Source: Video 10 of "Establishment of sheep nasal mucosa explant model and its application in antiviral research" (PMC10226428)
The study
The authors cut 8 mm discs of nasal mucosa from healthy 6-month-old lambs (inferior nasal concha, respiratory area), culture them mucosal side up at an air-liquid interface on transwell filters at 37°C and 5% CO2, test the state of the tissue over days in culture, and then use the explants for infection and antiviral experiments.

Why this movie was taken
It appears to belong to the set that checks the cilia of explants at different culture times. An explant was folded so that its ciliated surface faced outward, and the folded position was filmed by ordinary light microscopy. No stain or fluorescent marker is described for this method; the view is a single panel. The file has no descriptive caption and the frames carry no label, so the culture day is not known, and no treatment is stated. Frame interval, playback speed and scale are not given.

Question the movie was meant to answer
Is there ciliary movement along the folded edge of the explant at this culture time, and if so, what is it like?

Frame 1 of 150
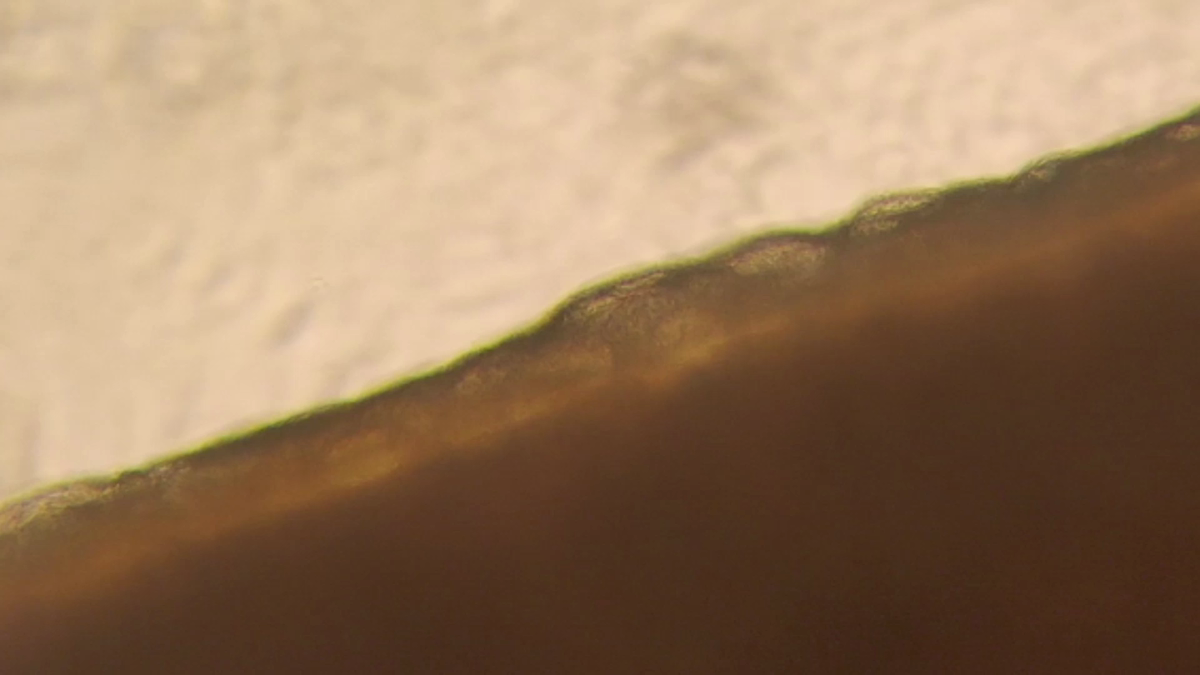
The tissue is the respiratory lining of a lamb's nose, folded so that its epithelium forms the outer edge. In this pseudostratified epithelium, ciliated cells stand among mucus-secreting goblet cells, with basal cells beneath that can replace both. Each ciliated cell normally carries a couple of hundred motile cilia, several micrometres long. Axonemal dynein burns ATP to bend them, typically around ten times a second in mammalian airways, and neighbouring cilia beat in metachronal waves that carry mucus and trapped particles, including viruses, along the surface. Beating therefore tests whether the cultured cells still have intact cilia and the energy to drive them, which matters if the explant is to stand in for a living nose during infection.

Here the epithelial surface is continuous, with no obvious gap or peeling sheet along the fold. A thin translucent rim, probably epithelium with some underlying tissue, borders a mucosa too thick to pass much light. Low bulges with paler, granular patches interrupt the rim; they could be cell clusters, surface folds or adhering mucus. No separate ciliary fringe is resolved, and refraction at the edge could hide one, so this frame cannot show whether cilia are present or beating. Later frames must show flicker at the border, or specks carried through the adjacent fluid.

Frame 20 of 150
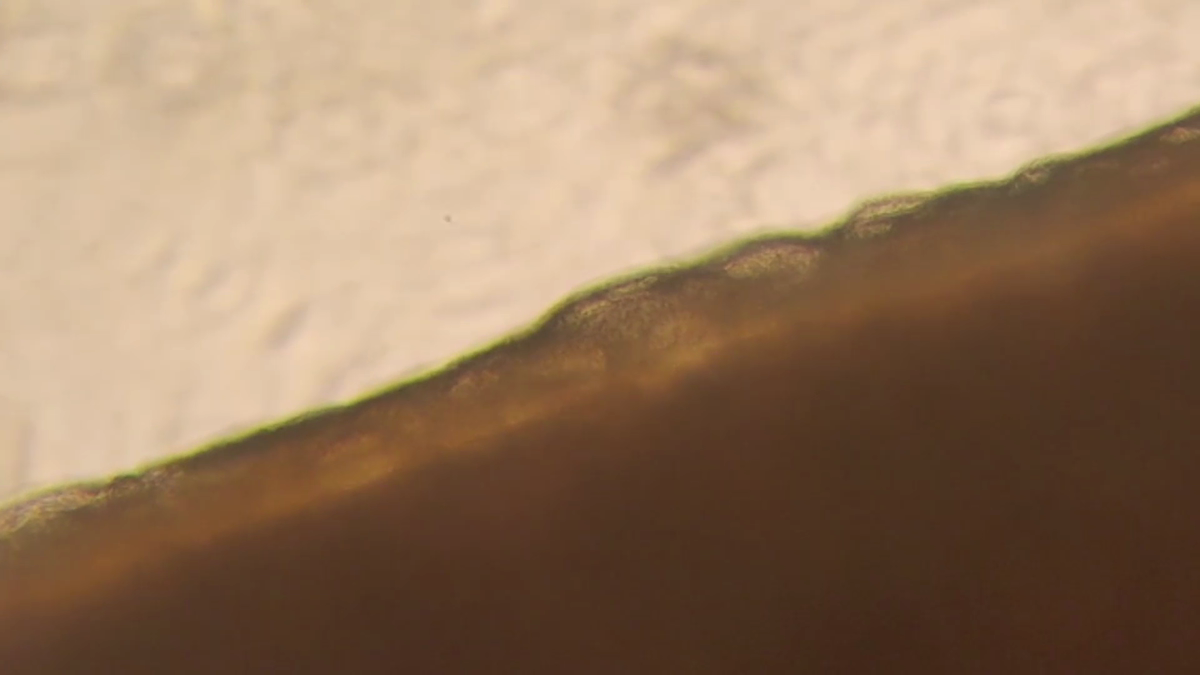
Fluid is already moving along the epithelium, so working cilia are a real possibility from the start. A small speck, faint at first, advances by about a tenth of the field's width roughly parallel to the mucosa, and a larger out-of-focus ring nearer the surface goes the same way, while the tissue and the background shadows stay in place. Marks in the optics would not travel across the field, so these are suspended particles, perhaps shed cells or mucus.

Around frames 16–17 both particles step back together by the same amount, then go forward again. Separate particles sharing one jerk suggests that the whole fluid rocks, as when a dish is nudged, on top of a steady drift. Coordinated cilia could supply the drift, and so could slow movement of the medium.

The epithelium keeps its continuous outline, with no visible shedding. Border sharpness changes along the whole fold at once, which is a focus shift. Once that settles, the fine texture of the granular patches on two bulges still fluctuates more than comparable stretches of plain border. Cilia seen face-on could do this, but at this strength it cannot be called beating.

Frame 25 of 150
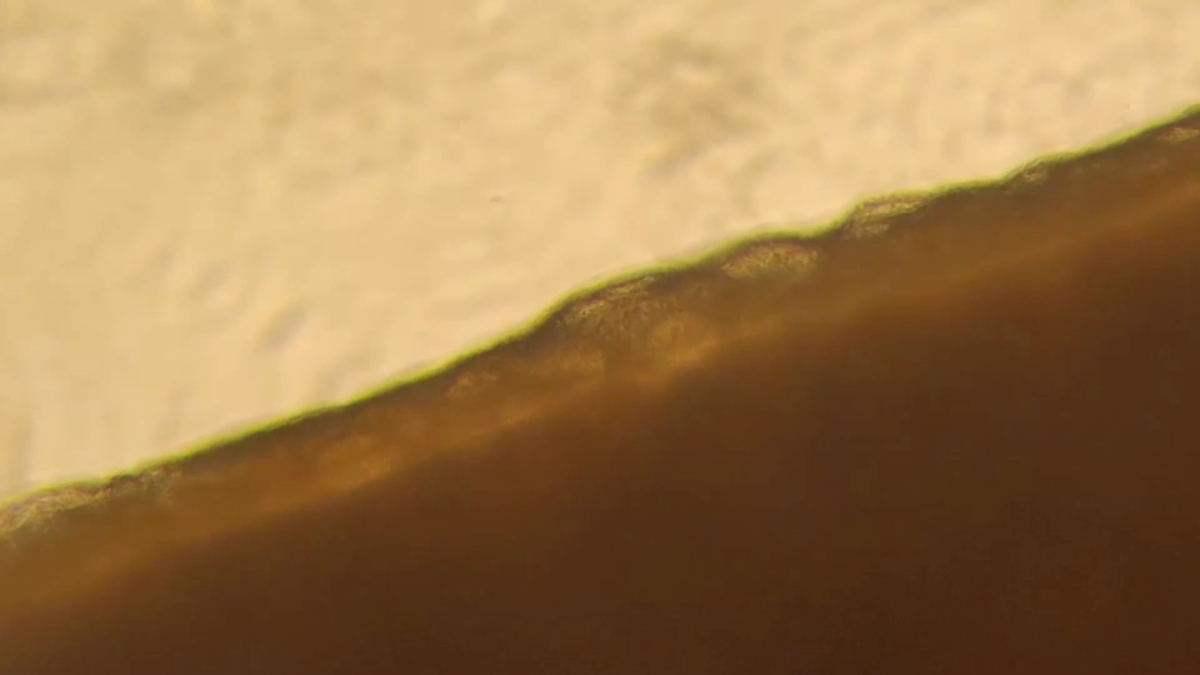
The fluid close to the epithelium keeps moving while the fluid farther out pauses, which is a first hint that the surface itself drives the flow. The speck and the defocused ring advance in step, hesitate together around frames 22–24, then jump forward together. In that pause small faint particles beside the border continue along the mucosa in the same direction. If bulk movement of the medium were the only motor, fluid next to a stationary wall should be the slowest. The near-surface tracks are still short and faint, so this is suggestive only.

The shared hesitation fits rocking of the whole fluid added to a steadier current. The fixed shadows do not move because they are probably out-of-focus features that are not carried by the fluid.

The epithelium's outline, bulges and granular patches stay in register, with no shedding, swelling or contraction and no resolved ciliary fringe. The late change in tint affects fluid and tissue alike, so it is not a change in the mucosa.

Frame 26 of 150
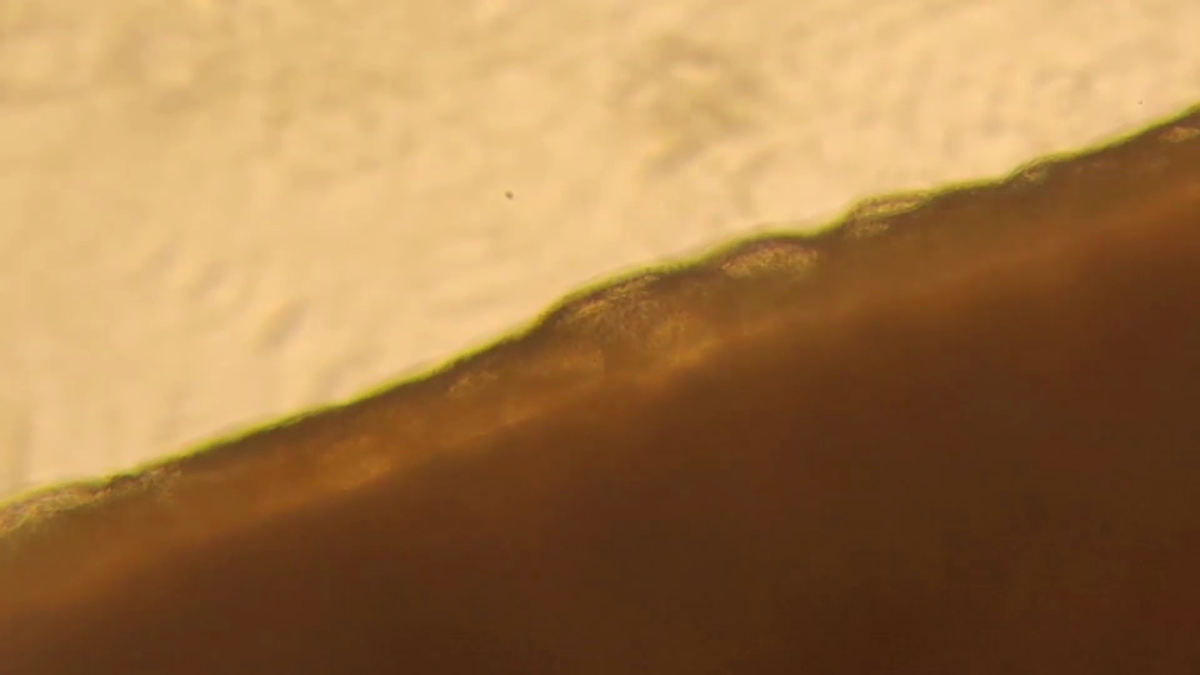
The current along the epithelium continues in this single step. The speck, the defocused ring and small particles close to the border all move in the same direction while the tissue and background shadows hold still. Several separate particles sharing one direction means the fluid itself is moving. One step cannot show whether flow is faster near the cells, because the distances covered differ too little.

The tiny speck beside the epithelium near the edge of view is crisper here, and a fainter one follows behind it along the border. Their coming paths should test whether ciliary drive is involved, because cilia would make the fluid fastest near the surface.

The bulges and granular patches keep their shape and place, and no fringe is resolved. The tint shift in the deep mucosa is shared with the fluid and says nothing about the cilia.

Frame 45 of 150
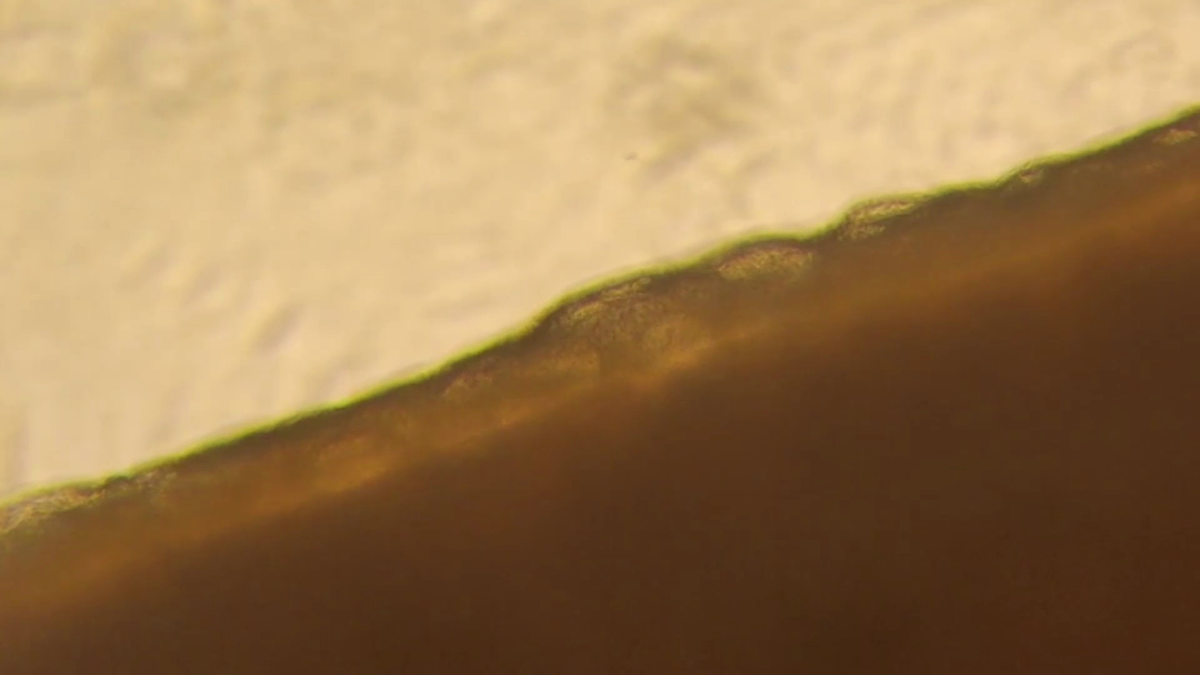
The epithelial surface is probably driving the current, the best evidence so far that its cilia work. A small particle close to the border travels along the mucosa for the whole interval and covers about one and a half times the distance of the speck farther out. Fluid dragged past a still wall by other forces should be slowest beside it. In bead measurements on human nasal cells, particles nearest the beating cilia moved fastest [PMC5510807]. The particle could lie at another depth than the border, so this is strong but not conclusive.

Around frames 36–39 the speck and the defocused ring reverse together by equal amounts, then surge forward, while the near-surface particle shows no matching reversal. The whole fluid seems to rock, as after a nudge to the dish, and friction at the tissue would damp that rocking close to the cells. The other speck near the border moves ahead for two more frames and is then lost near the edge of view.

The epithelium keeps its outline and no strokes are resolved. Fine texture in the granular patches of two bulges changes from frame to frame more than movement or focus explains, which face-on cilia could cause.

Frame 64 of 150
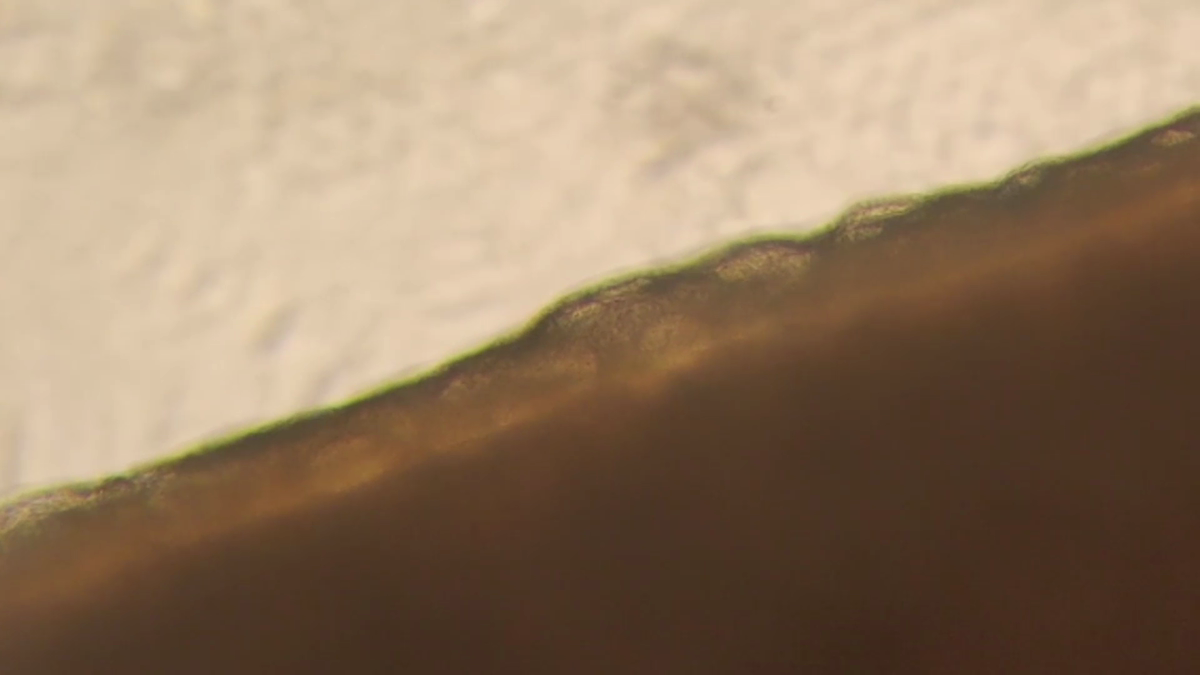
The current continues along the mucosa, and the rocking of the fluid has died down. The speck covers about as much ground per frame as before, with only short hesitations, while the epithelium and background shadows hold still. The defocused ring leaves the field near frame 50, still heading the same way, and the small particle beside the border stays ahead of the speck's pace until it is lost at about the same time. A flow that outlasts the rocking needs a continuing motor, and ciliary pumping is the likeliest one, although slow drift of the medium could contribute.

A broad, faint, out-of-focus ring also creeps along the mucosa at perhaps a third of the speck's pace, gradually moving outward. It probably lies at another depth, so the flow is not uniform around the fold.

The outline and bulges are unchanged, with no visible shedding or resolved fringe. In two bulges the granular texture flickers faster than once every few frames, whereas plain border of similar contrast does not. This may be cilia viewed face-on; video compression of fine texture is a possible alternative. The tint shift affects fluid and tissue alike.

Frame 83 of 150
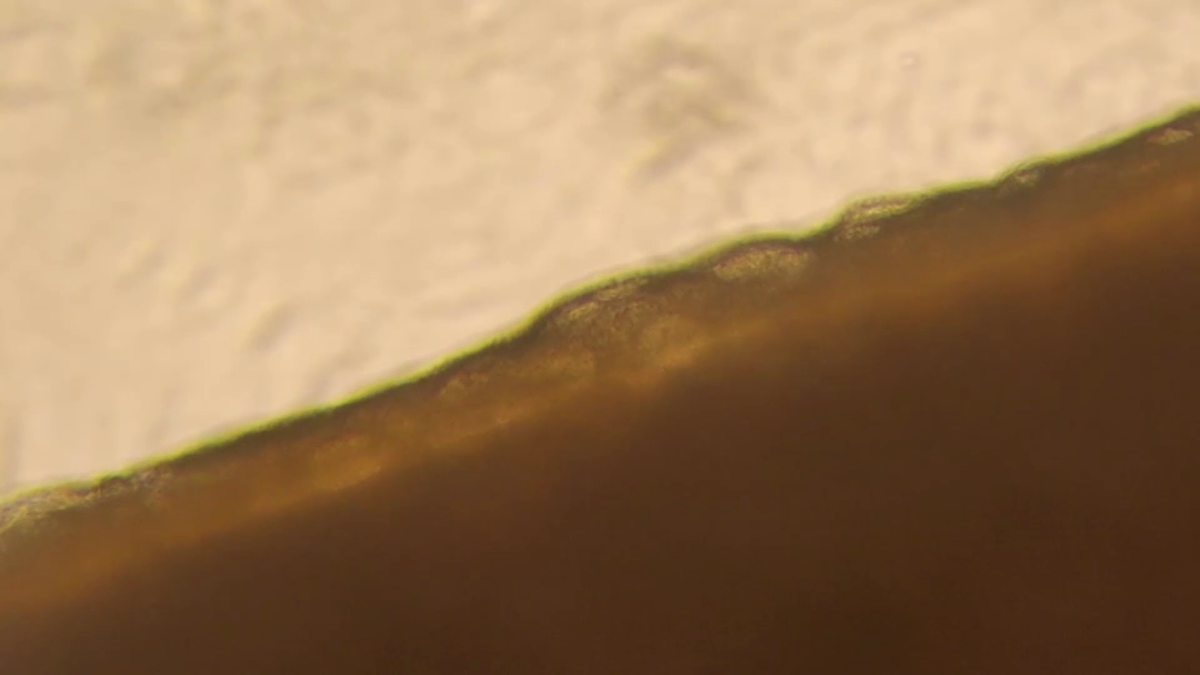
A sustained current runs past the epithelium, as working cilia would produce, though no stroke is resolved. The speck keeps the same average pace along the mucosa, with a near stop around frames 68–72 and a jump afterward, while the tissue and background shadows stay fixed. It stays about equally far from the surface, so the flow carries it along the epithelium. It also changes from a dark dot to a faint pale ring, as a particle drifting in depth would.

The slow, broad out-of-focus ring advances in the same direction, still well behind the speck. Flow that differs between places but shares one direction could come from cilia acting along a curved surface, or from bulk drift slowed by the nearby dish. No particle beside the border is clear enough here to repeat the near-surface comparison.

The epithelial outline and bulges are unchanged. Rapid texture changes persist in the granular patches of the same two bulges, while plain border stays steadier. That localisation is what patches of beating cilia seen face-on would give, but compression of fine detail could mimic it.

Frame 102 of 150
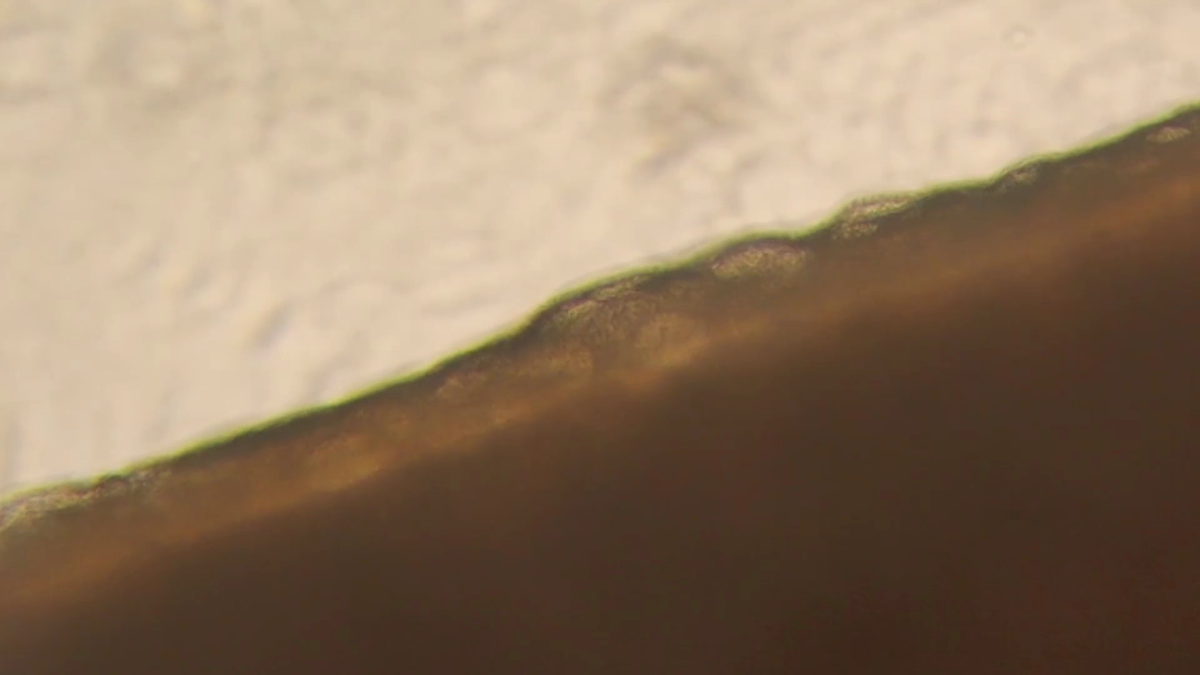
Fluid still flows along the epithelium in the same direction, but unevenly. The speck, now a pale ring, nearly stalls early, then makes a large advance and almost stops at the end, without clearly reversing, while the tissue and background shadows stay fixed. During the early stall a fainter particle between it and the surface keeps moving along the mucosa, and another close to the border advances soon afterward. Their tracks are too short to set a speed ranking, but they show that the current itself had not stopped.

Some of the unevenness may come from video compression, which can hold so faint an object in place and then release it. Disturbed medium or patchy, intermittent beating could add to it. Uneven steps therefore say little about the cilia.

The epithelium keeps its outline and bulges. The granular patches on two bulges continue to change texture rapidly, more than plain border of similar contrast, which could be cilia viewed face-on. No fringe or individual stroke is resolved, so beating is still inferred.

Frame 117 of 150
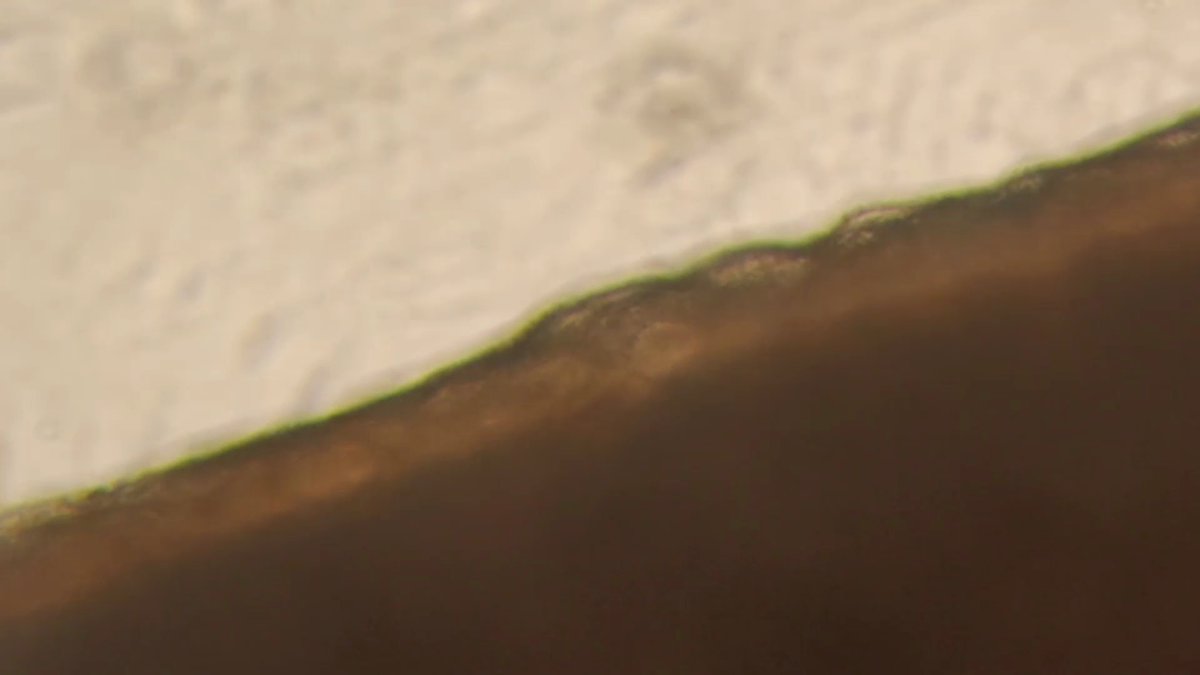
The current past the epithelium persists, while the mucosa's own apparent movement late in this interval is probably not its own. The outline holds steady at first, then the whole fold shifts slightly toward its deep side while the granular patches blur and the background shadows change form. Ciliated cells could not displace the mucosa as one body; refocusing, perhaps with a small movement of the explant, fits better. The lost granular detail is therefore not loss of cilia or cell damage.

Until that blur begins, the granular patches on two bulges keep their rapid texture changes, a possible face-on view of beating cilia. As focus changes, a pale band outside the border grows stronger just as the granular detail fades, which suggests a defocused edge.

The speck keeps travelling along the mucosa in its earlier direction, with an advance, a near stop and another advance, and by the end it is at the limit of view or gone. Uneven pace alone cannot separate ciliary pumping from drifting medium. A faint ring now appears in the fluid nearer the epithelium. It may only have become visible with the focus change; if it is a particle, its path could test the flow again.

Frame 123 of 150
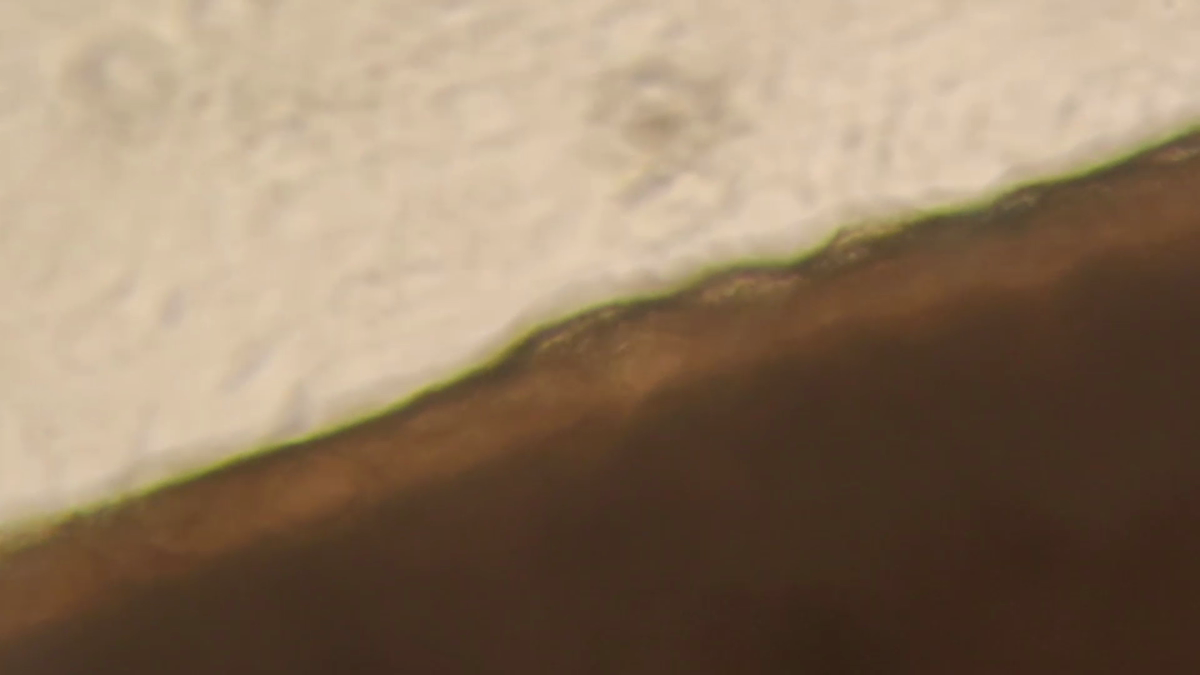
Particles still move along the epithelium, even though the fold shifts in view. Relative to the tissue, the faint ring in the fluid advances along the mucosa and sharpens into a small dark dot; in the frame itself it looks nearly still because the fold and background shift the other way. A fainter particle hugging the border seems to travel faster than it does. That again suggests flow driven at the surface, though both are weak signals during refocusing.

A translucent band now stands out just outside the border, following the fold and its bulges. Cilia with their overlying fluid or mucus would sit here, and so would the blurred edge of another part of the fold at a different depth. The band has strengthened in step with the loss of granular detail, so defocus is the better reading. It shows no individual cilia, travelling wave or clear flicker.

The fold moves further toward its deep side, most in the last step, and the background shadows shift in a broadly similar direction. That points to movement of the view or focus rather than tissue contraction.

